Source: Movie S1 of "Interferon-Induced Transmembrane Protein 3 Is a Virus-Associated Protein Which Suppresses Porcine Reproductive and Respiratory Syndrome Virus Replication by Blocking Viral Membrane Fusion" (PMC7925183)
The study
The authors overexpress or knock down IFITM3, an interferon-induced membrane protein, in Marc-145 monkey kidney cells and pig alveolar macrophages, and test what it does at different steps of PRRSV infection.

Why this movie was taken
It is the empty-vector condition of a co-culture assay. Marc-145-Vector donor cells, infected with GFP-expressing PRRSV (0.1 MOI, 48 h), were mixed about 1:1 with Marc-145-Vector target cells expressing red fluorescent protein for 2 h. Target cells were then sorted out, plated and kept 12 h at 37˚C before filming. Red marks target cells; green reports GFP-PRRSV infection; cells with both are counted as infected targets. Single panel, time-lapse fluorescence, an image every 5 min according to the methods; no clock or scale bar is visible in the two frames checked.

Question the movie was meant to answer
Does GFP-PRRSV infection change among the target cells over time, and how are any infected cells distributed?

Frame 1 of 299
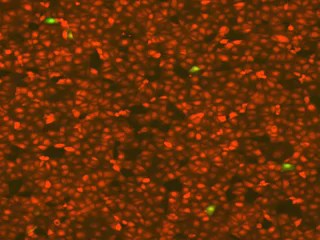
Marc-145 cells are monkey kidney epithelial cells that PRRSV, an enveloped positive-strand RNA virus, can infect. From other work, the virus enters by CD163-dependent endocytosis, fuses with the endosomal membrane, replicates in the cytoplasm and buds into internal membranes before release; it can also pass directly between touching cells. IFITM3 restricts many enveloped viruses at the endosomal fusion step. These empty-vector cells have only their endogenous IFITM3, so they give the baseline for spread. RFP identifies target cells, while GFP reports viral gene expression and so appears only after entry and replication have begun.

The targets now form a dense, nearly confluent sheet with a few small gaps, and RFP level varies from cell to cell. Infection is rare: about five clearly GFP-positive cells, plus one or two faint ones, sit scattered among many hundreds of uninfected neighbours. Several carry both signals, as expected of infected targets. The brightest, near one edge of the sheet, shows little RFP and could be a donor that escaped sorting or a target whose RFP is masked by strong GFP. The isolated positions suggest separate founder infections, probably acquired during the 2 h co-culture or the 12 h afterwards, with no clusters of infected neighbours yet. Whether these founders infect adjacent cells is the test ahead.

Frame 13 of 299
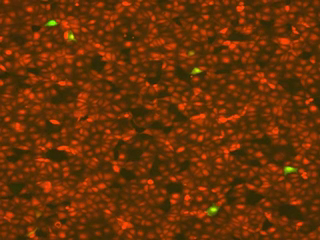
A new infected target has become visible: a cell two or three cell widths from the central founder, with no clear GFP at the start, turns faintly GFP-positive midway through the interval and is distinctly brighter by its end, while keeping some RFP. At one image per 5 min this covers about an hour, too short for entry, replication and reporter build-up, which in other work take several hours. The virus therefore probably entered before filming, and GFP has only now crossed detection. It may have come from the nearby founder or independently from a donor; its closeness alone cannot decide.

The original founders stay in place and intact. Several, including the weak one beside the brightest cell, gain GFP, consistent with continuing viral gene expression. No cell directly touching them has clearly turned on GFP. Elsewhere, uninfected targets shift, and some compact, RFP-bright cells flatten or elongate, as expected of a recently plated sheet still settling.

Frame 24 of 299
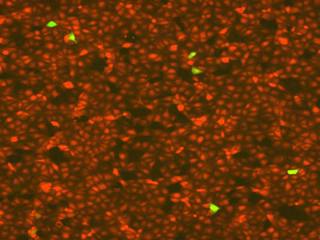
The infected target that lit up last time is now expressing viral genes strongly: its GFP climbs steadily over about 55 min, from faint to about as bright as the nearby founder, as it elongates. This supports the earlier reading that the virus entered before filming. Replication is probably amplifying viral RNA, and so reporter output, although GFP maturation delays the visible signal.

The outlying founders stay GFP-positive and in place. Two change shape, one becoming compact and bar-like, the other more angular with a sharper outline. They remain intact, so this looks like remodelling or crowding rather than lysis. The weak cells near the sheet edge stay weak, which suggests that infections differ in timing or expression.

No additional target clearly turns on GFP, so spread to contacting neighbours is not yet detectable, though recently infected cells would still be dark. Uninfected cells remain active: near two founders, one rounded RFP-positive target splits into a pair, consistent with division.

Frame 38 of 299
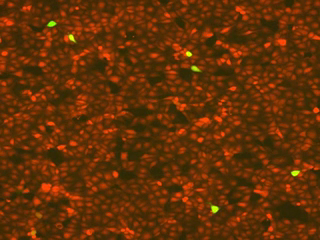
The infected cells are now contracting and rounding, while infection still has not visibly reached their neighbours. Over about 70 min, the elongated cell of the central pair, apparently the recently lit target, shortens to a compact ball and brightens. Its partner narrows to a tapered shape, the founder hugging an RFP-bright neighbour draws into a teardrop, and the lowest strong founder retracts to a compact body trailing a thin process. Such rounding could be early virus-induced damage, with weakened adhesion, but crowding or, for the ball-shaped cell, entry into mitosis is also possible; none has split or lysed. A thicker cell looks brighter in widefield, so the GFP gain may be partly geometric rather than new viral expression.

The same six strong and two weak cells account for the clear GFP signal. Among uninfected targets, one rounded cell splits into a pair that spreads, and a bright compact clump loosens as the gap beside it narrows, so the sheet is still growing and rearranging.

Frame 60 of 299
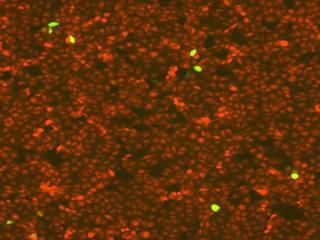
Infection is now becoming visible in cells beside the founders, the first sign in this movie compatible with local spread. Over about 110 min, a cell next to the upper outlying founder turns faintly GFP-positive, then brightens steadily, and a dimmer cell follows beside it. Faint GFP also appears next to the central pair, a few cells farther away, and beside the founder near the opposite edge. Because the founders remain intact and the new signals start dim, these look like fresh infections rather than daughter cells. Virus probably reached them hours earlier, possibly before filming, through contact or locally released particles. The faint central cells show little RFP, so their target identity is uncertain.

Another cell lights up quickly near the sheet edge, away from any strong founder, so independent infection also remains possible.

The ball-shaped central cell elongates again without dividing, which weakens the mitosis and irreversible-damage readings; the lowest founder withdraws its process and rounds, without visible lysis.

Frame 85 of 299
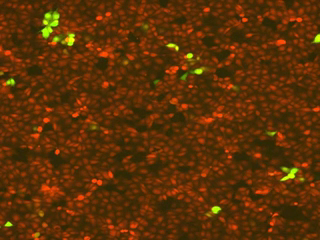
Infection is now spreading locally: over about 125 min the founders become centres of small foci. Around the upper outlying founder, adjoining cells light up faintly, then brighten almost together into a tight group of roughly seven or eight. The founder hugging an RFP-bright neighbour gains GFP-positive companions, so the two foci nearly join, and the founder near the opposite edge acquires several bright, angular neighbours. Division cannot explain this, because the new cells start dim around founders that persist.

The near-synchrony suggests one wave of transmission hours earlier, when the founders probably first released or passed on progeny virus. Contact transfer and short-range diffusion of particles would look alike here.

Spread is uneven. The compact lowest founder gains only one faint neighbour, late, so strong GFP does not guarantee rapid spread. Isolated cells also turn on, several at the field edges and some dim ones with RFP amid uninfected targets. These may reflect free virus or slow initial infections; edge cells could have sources out of view. No lysis is evident.

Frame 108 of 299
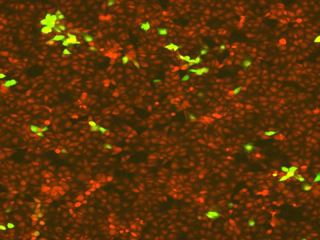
Infection is now spreading on two scales: existing foci enlarge while new, separate infections multiply across the sheet. Over about 115 min, cells bordering the two upper foci turn on GFP, and one just below them goes from dim to bright within about an hour. Many lone cells also light up several cell widths from any strong founder, mostly in the upper half and toward one side. Short-range contact cannot easily explain these, so released virus carried in the medium probably contributes, although slow initial infections and movement of infected cells remain possible.

Two small groups behave differently from the earlier founder-led foci: two or three adjoining cells brighten almost together, with no strong founder beforehand. They may share a virus source or descend from one infected cell that divided while still dark. Several begin with mixed RFP and GFP, supporting target identity, before GFP dominates.

The first infected cell is also lost. The lowest founder stays bright until the last 5 min, then drops to a faint ghost in its old place, while its neighbour, which had brightened against it, keeps its GFP. Rupture of the plasma membrane and escape of soluble GFP fits this speed and the ghost better than detachment. In other work PRRSV activates apoptosis late in infection of these cells (PMC4911139). Most targets remain GFP-negative.

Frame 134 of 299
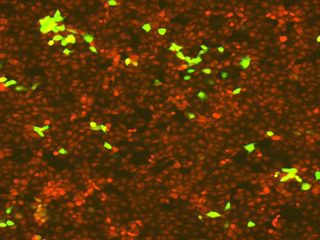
Infection is now mainly maturing in targets that were already infected, while a smaller set of new cells crosses the GFP threshold. Over about 130 min, many lone, dim cells become strongly positive, including several below the upper-central group and others scattered through the lower half of the sheet. Their gradual rise fits viral gene expression building up after entry hours earlier. Fresh faint cells appear near that group, beside the pair at the field edge and around the site where the lowest founder was lost, so local transmission probably continues; virus shed by that founder before or as it died could have reached these neighbours. An RFP-bright cell touching the large upper focus gains GFP, supporting target identity.

A second infected cell is lost. In the elongated row of the upper-central group, the middle cell, already the dimmest, loses most of its GFP within about 10 min and leaves a gap between two compact neighbours. Membrane rupture with GFP leakage would explain this, though detachment or retraction remains possible. Most other infected cells stay intact, and most targets remain GFP-negative.

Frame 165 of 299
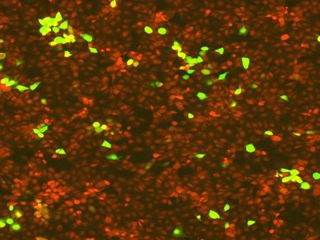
Infection keeps seeding new sites while the older foci start to show strain. Over about 155 min, more lone cells turn on GFP far from the large foci: one near the upper edge, one toward the right side and one near the lower edge each rise from undetectable to clear, while two faint cells flanking the central gaps become bright. This scatter strengthens the case for released virus acting at a distance, though each entry probably happened hours earlier. Local spread continues too: the lower-left group gains bright members, and faint cells, some still carrying RFP, appear beside the central founder pair late in the interval.

In the large upper focus, the merged mass opens into separate, angular cells, and the branching focus near the opposite edge becomes more compact. Infected cells are probably losing spread area and adhesion, an early cytopathic effect, although crowding or movement could contribute. Most keep their GFP, so widespread lysis is not evident, and most targets remain negative.

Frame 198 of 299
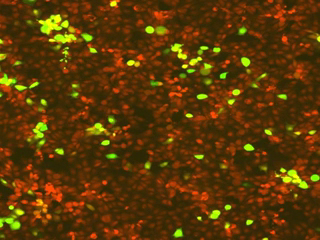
Infected cells keep dying, now with more than one appearance, while the virus keeps reaching new targets. Over about 165 min, the bright cell just below the large upper focus stretches within the first hour, then breaks into a string of small GFP-positive fragments that drift apart. This looks like apoptosis, which PRRSV is known to induce in Marc-145 cells (PMC4911139), although no death marker confirms it. In the isolated upper pair, one cell gradually dims and swells while its partner stays bright. A slow dimming of this kind, unlike the sudden losses seen earlier, could be a failing membrane leaking GFP, or a cell lifting out of focus.

Many formerly angular infected cells, including those in the upper foci, become rounder, which strengthens the case for weakened adhesion before death.

Infection continues on both scales: cells beside the left-central and central groups rise from faint to clear GFP, and new dim, lone positives appear across the sheet, some retaining RFP. Most targets remain GFP-negative, and death is still confined to a few infected cells.

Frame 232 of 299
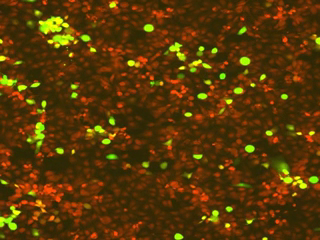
The infection has reached a plateau, with new GFP-positive targets and cell loss now roughly balancing. Over about 170 min, the dim, swollen partner in the isolated upper pair fades out within the first half hour, and a similar swollen cell in the upper-central group dims and disappears later. This favours membrane failure with GFP leakage, although lifting out of focus still cannot be excluded.

In the focus near the opposite edge, a large bright cell stays bright for about 85 min, then dims in place over about 20 min until almost nothing is left, again as expected of a ruptured cell. A separate, blurred GFP signal appears in the gap beside the focus just before this loss and keeps brightening afterwards. Free GFP would disperse quickly in medium, so the blur is more probably another infected cell or clump lifting above the sheet than the contents of the lost cell. The earlier apoptotic-looking fragments scatter and mostly vanish.

Infected survivors keep rounding, and the broad, dim cells of the left-central group contract abruptly near the end. A weakly positive cell beside the gap shrinks into a small bright body, suggesting condensation before death.

A few lone dim cells still gain GFP, but most targets remain negative.

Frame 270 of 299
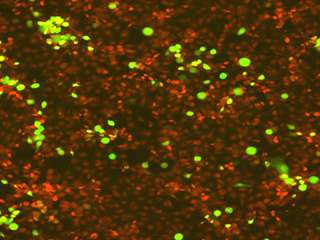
A few infected cells collapse, but most persist and hardly any new ones appear, so the infected population is nearly static. Over about 190 min, the two neighbours in the isolated pair between the large upper focus and the left-central group stay stable, then shrink together within about half an hour into small angular remnants. One now shows relatively more RFP, so GFP may be lost faster or RFP is no longer masked. Their synchrony suggests that they were infected at a similar time, perhaps as sister cells. Such abrupt condensation fits apoptosis, although no death marker confirms it. A bright cell beside the large upper focus also contracts within the first hour, an elongated cell near the central gap rounds up, and a broad cell in the lower group fades away over about two hours, much more slowly than the earlier ruptures.

The blurred GFP signal beside the focus near the opposite edge brightens a little, then holds, which supports a partly detached, still tethered cell or cell clump over leaked GFP. Some large, rounded infected cells nevertheless remain bright.

No new focus clearly forms, and most targets remain GFP-negative; some could be infected but still dark.

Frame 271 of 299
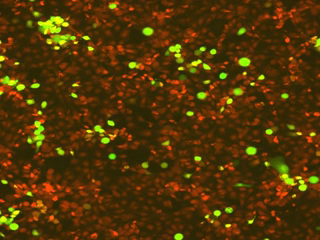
The infected sheet does not visibly change over this single 5 min step. No target newly crosses the GFP threshold, and no infected cell fragments, fades or detaches. The rounded cells of the left-central group and those around the original central founders keep their shapes and brightness. This stillness is expected: in this movie GFP has taken tens of minutes or more to build up, and although single infected cells have emptied within 5 to 20 min, such losses have been isolated and mostly hours apart. Viral replication and slow cell damage could both be continuing unseen.

The blurred GFP signal beside the focus near the opposite edge also holds its shape, which again fits a tethered, partly detached cell better than freely leaking GFP. In the lower-left region, several cells still carry weak GFP together with RFP, which supports their identity as infected targets. They may be at an early stage or expressing viral genes poorly; one step cannot tell which.

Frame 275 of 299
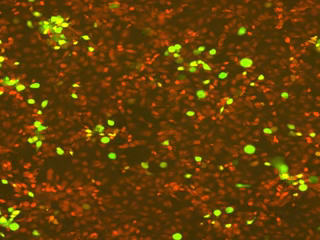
The whole sheet is disturbed, and infected cells lose their GFP abruptly at many widely separated sites. Over about 20 min, the large round cell between the upper foci and another beside the upper-central group stay bright, dim together, then almost vanish. The infected cell beside an RFP-bright cluster between the upper foci disappears in the last 5 min, while the rounded cell at the outer end of the focus near the opposite edge fades. The large upper focus and left-central group also lose bright members, and a cell of the central group turns patchy.

Loss this fast, sometimes through a dim ghost of the same outline, fits membrane rupture better than reduced expression; many infected cells stay bright, which argues against bleaching. The uninfected targets react too: after hours of near-stillness the RFP sheet suddenly rearranges, and RFP-bright and weakly GFP-positive cells in the lower-left cluster fade or vanish. A disturbance shared by the whole dish, such as a medium, osmotic or temperature change, therefore probably set this off, with virus-weakened cells failing readily; washing away of loosely attached cells could add to the loss. The signal also rises over cell-free gaps, which may be leaked protein, a change in the medium or an imaging change.

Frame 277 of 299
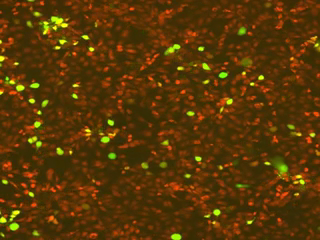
The infected cells are failing in a burst, each losing its GFP within about 5 to 10 min. A large round cell below the upper-central group, two others toward the opposite edge and one near the lower edge first dim in place, then disappear. Another very large round cell stays bright for 5 min before dropping to a faint ghost of the same outline. That sequence fits plasma-membrane rupture letting soluble GFP escape, probably after swelling or as secondary necrosis following apoptosis; detachment would not readily leave a dim, in-place ghost. The row in the upper-central group and a cell of the central group instead break into faint specks, closer to apoptotic fragmentation.

The loss favours infected cells but is not confined to them. Since the burst began, about a quarter of the bright GFP-positive cells have lost at least half their signal, whereas among bright RFP-only targets about one in twenty has done so and about one in seven has lost a third or more. The remaining targets shift and many look more elongated, with the RFP-bright cluster in the lower-left largely gone. This strengthens the reading of a shared disturbance that infected cells tolerate poorly. No new target clearly turns on GFP.

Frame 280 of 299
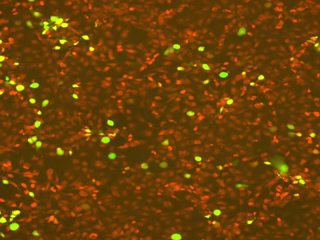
Membrane failure continues in individual infected cells, but the burst has slowed. Over about 15 min, the faint ghost left by the very large round cell near the upper-central group fades stepwise until almost nothing remains, as expected if the last soluble GFP drains from a ruptured cell. In the upper-central group, the large elongated cell touching a bright round partner loses most of its GFP, mainly in the last 10 min, leaving a dim outline around a patch with relatively more RFP. Its partner stays bright, so this cell is probably losing membrane integrity on its own, although partial detachment is possible.

Most other infected cells, including the rounded left-central group, keep their shape and GFP, and no new target clearly turns on. The field-wide background jump in the last frame, even over cell-free gaps, is probably an imaging change; because background had dropped again after its earlier rise, leaked GFP now looks a less likely explanation for that rise too.

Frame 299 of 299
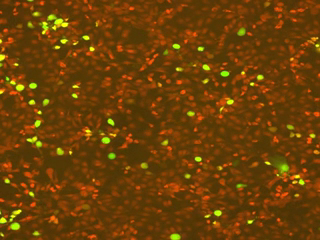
The infection ends in slow attrition: over about 95 min, infected cells fail one at a time and no new target clearly turns on GFP. In the upper-central group, the elongated cell that was losing GFP shrinks to a small, dim remnant while its bright partner persists, supporting membrane failure in that cell alone. Below the central group, one of two dim, round cells holds its outline for over an hour, then vanishes within about 15 min, a pace that suggests rupture, though detachment is possible. Late on, a bright cell in the large upper focus becomes broader and paler, perhaps swelling before lysis. Most other rounded infected cells persist, so the earlier burst did not continue.

Across roughly 25 h, rare founders gave rise to local foci plus scattered single infections, probably through both short-range transfer and released virus. Most targets remain GFP-negative; they may have escaped infection, resisted it or still be dark. This movie alone cannot show IFITM3's effect.

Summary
PRRSV enters Marc-145 targets, replicates in their cytoplasm and, in this reporter strain, drives GFP, which therefore lags entry by hours. Filming begins with about five clear founders in a nearly confluent RFP-positive sheet. Over the first 2 to 3 h these founders brighten and one more target turns on, probably infected before filming. From about 4 h (frame 46), cells beside the founders become positive, and by 7 h (frame 85) tight foci have formed. From about 7 to 9 h (frames 85 to 108), single infections also appear across the sheet, probably seeded partly by released virus. By about 14 h (frame 165), roughly 80 cells are positive.

Damage builds meanwhile: one founder ruptures at 9 h (frame 108), infected cells round up, and one fragments by 16 h (frame 198). From then to about 22 h the infected population is on a plateau near 100 cells, with few gains and few losses. Near 23 h (frames 272 to 277) the whole sheet is disturbed and about a quarter of the bright infected cells lose GFP within minutes, best explained by membrane rupture; a smaller share of uninfected targets is lost too. Slower losses continue to about 25 h, while most targets remain GFP-negative.

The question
Partly answered. GFP-PRRSV infection clearly increases among the targets: about five positive cells at frame 1, about ten at frame 60, about 80 at frame 165 and about 100 at frames 198 to 271. Frame 299 shows fewer because infected cells are lost, so a late count underestimates cumulative infection. Distribution is mixed: compact foci around some founders (frames 85 and 165) and scattered singles and pairs (frames 108 to 165).

The movie cannot separate contact transfer from short-range diffusion of particles; in other work PRRSV clusters in MARC-145 cells arise by cell-to-cell transfer (PMC1635561). Strong GFP can mask RFP, so some positives may be escaped donors. The companion IFITM3-overexpression movie starts with a similar handful of positives and peaks near 40 in a field of similar apparent cell density. That fits restriction of spread, but it is one field per condition, and the Movie S1/S2 assignment is not fully certain.

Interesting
1. Large, rounded infected cells across the field lost GFP almost together (frames 272 to 277) while the uninfected sheet suddenly shifted and also lost some RFP-bright cells. The companion movie shows no such sheet-wide shift, so an outside disturbance probably ruptured virus-weakened cells; the late loss should not be read as the natural course of infection. The trigger is unknown. Test with a membrane-impermeant dye, caspase and necroptosis inhibitors, logged temperature and medium changes, and an uninfected control dish.

2. Founders differed: the upper one seeded a large focus, whereas the strongly GFP-positive lowest one had one bright close neighbour when it ruptured at frame 108, and only a few more cells nearby turned on by frame 165. Early death may have cut its virus output short, or neighbours may differ in susceptibility. The difference is clear, but rests on few founders. Test with single-cell virus-release assays, CD163 staining, and neutralizing antibody or an overlay to block free virus.

3. Visible new infections dwindled after about frame 198 although most targets stayed negative. Interferon from infected cells might have protected them, but falling virus output, low CD163 or a sheet in which only some cells are permissive to free virus, as reported for MARC-145 cells (PMC1635561), are alternatives; confidence is low. Test with a JAK inhibitor, interferon-response reporters, and rechallenge of sorted GFP-negative cells.

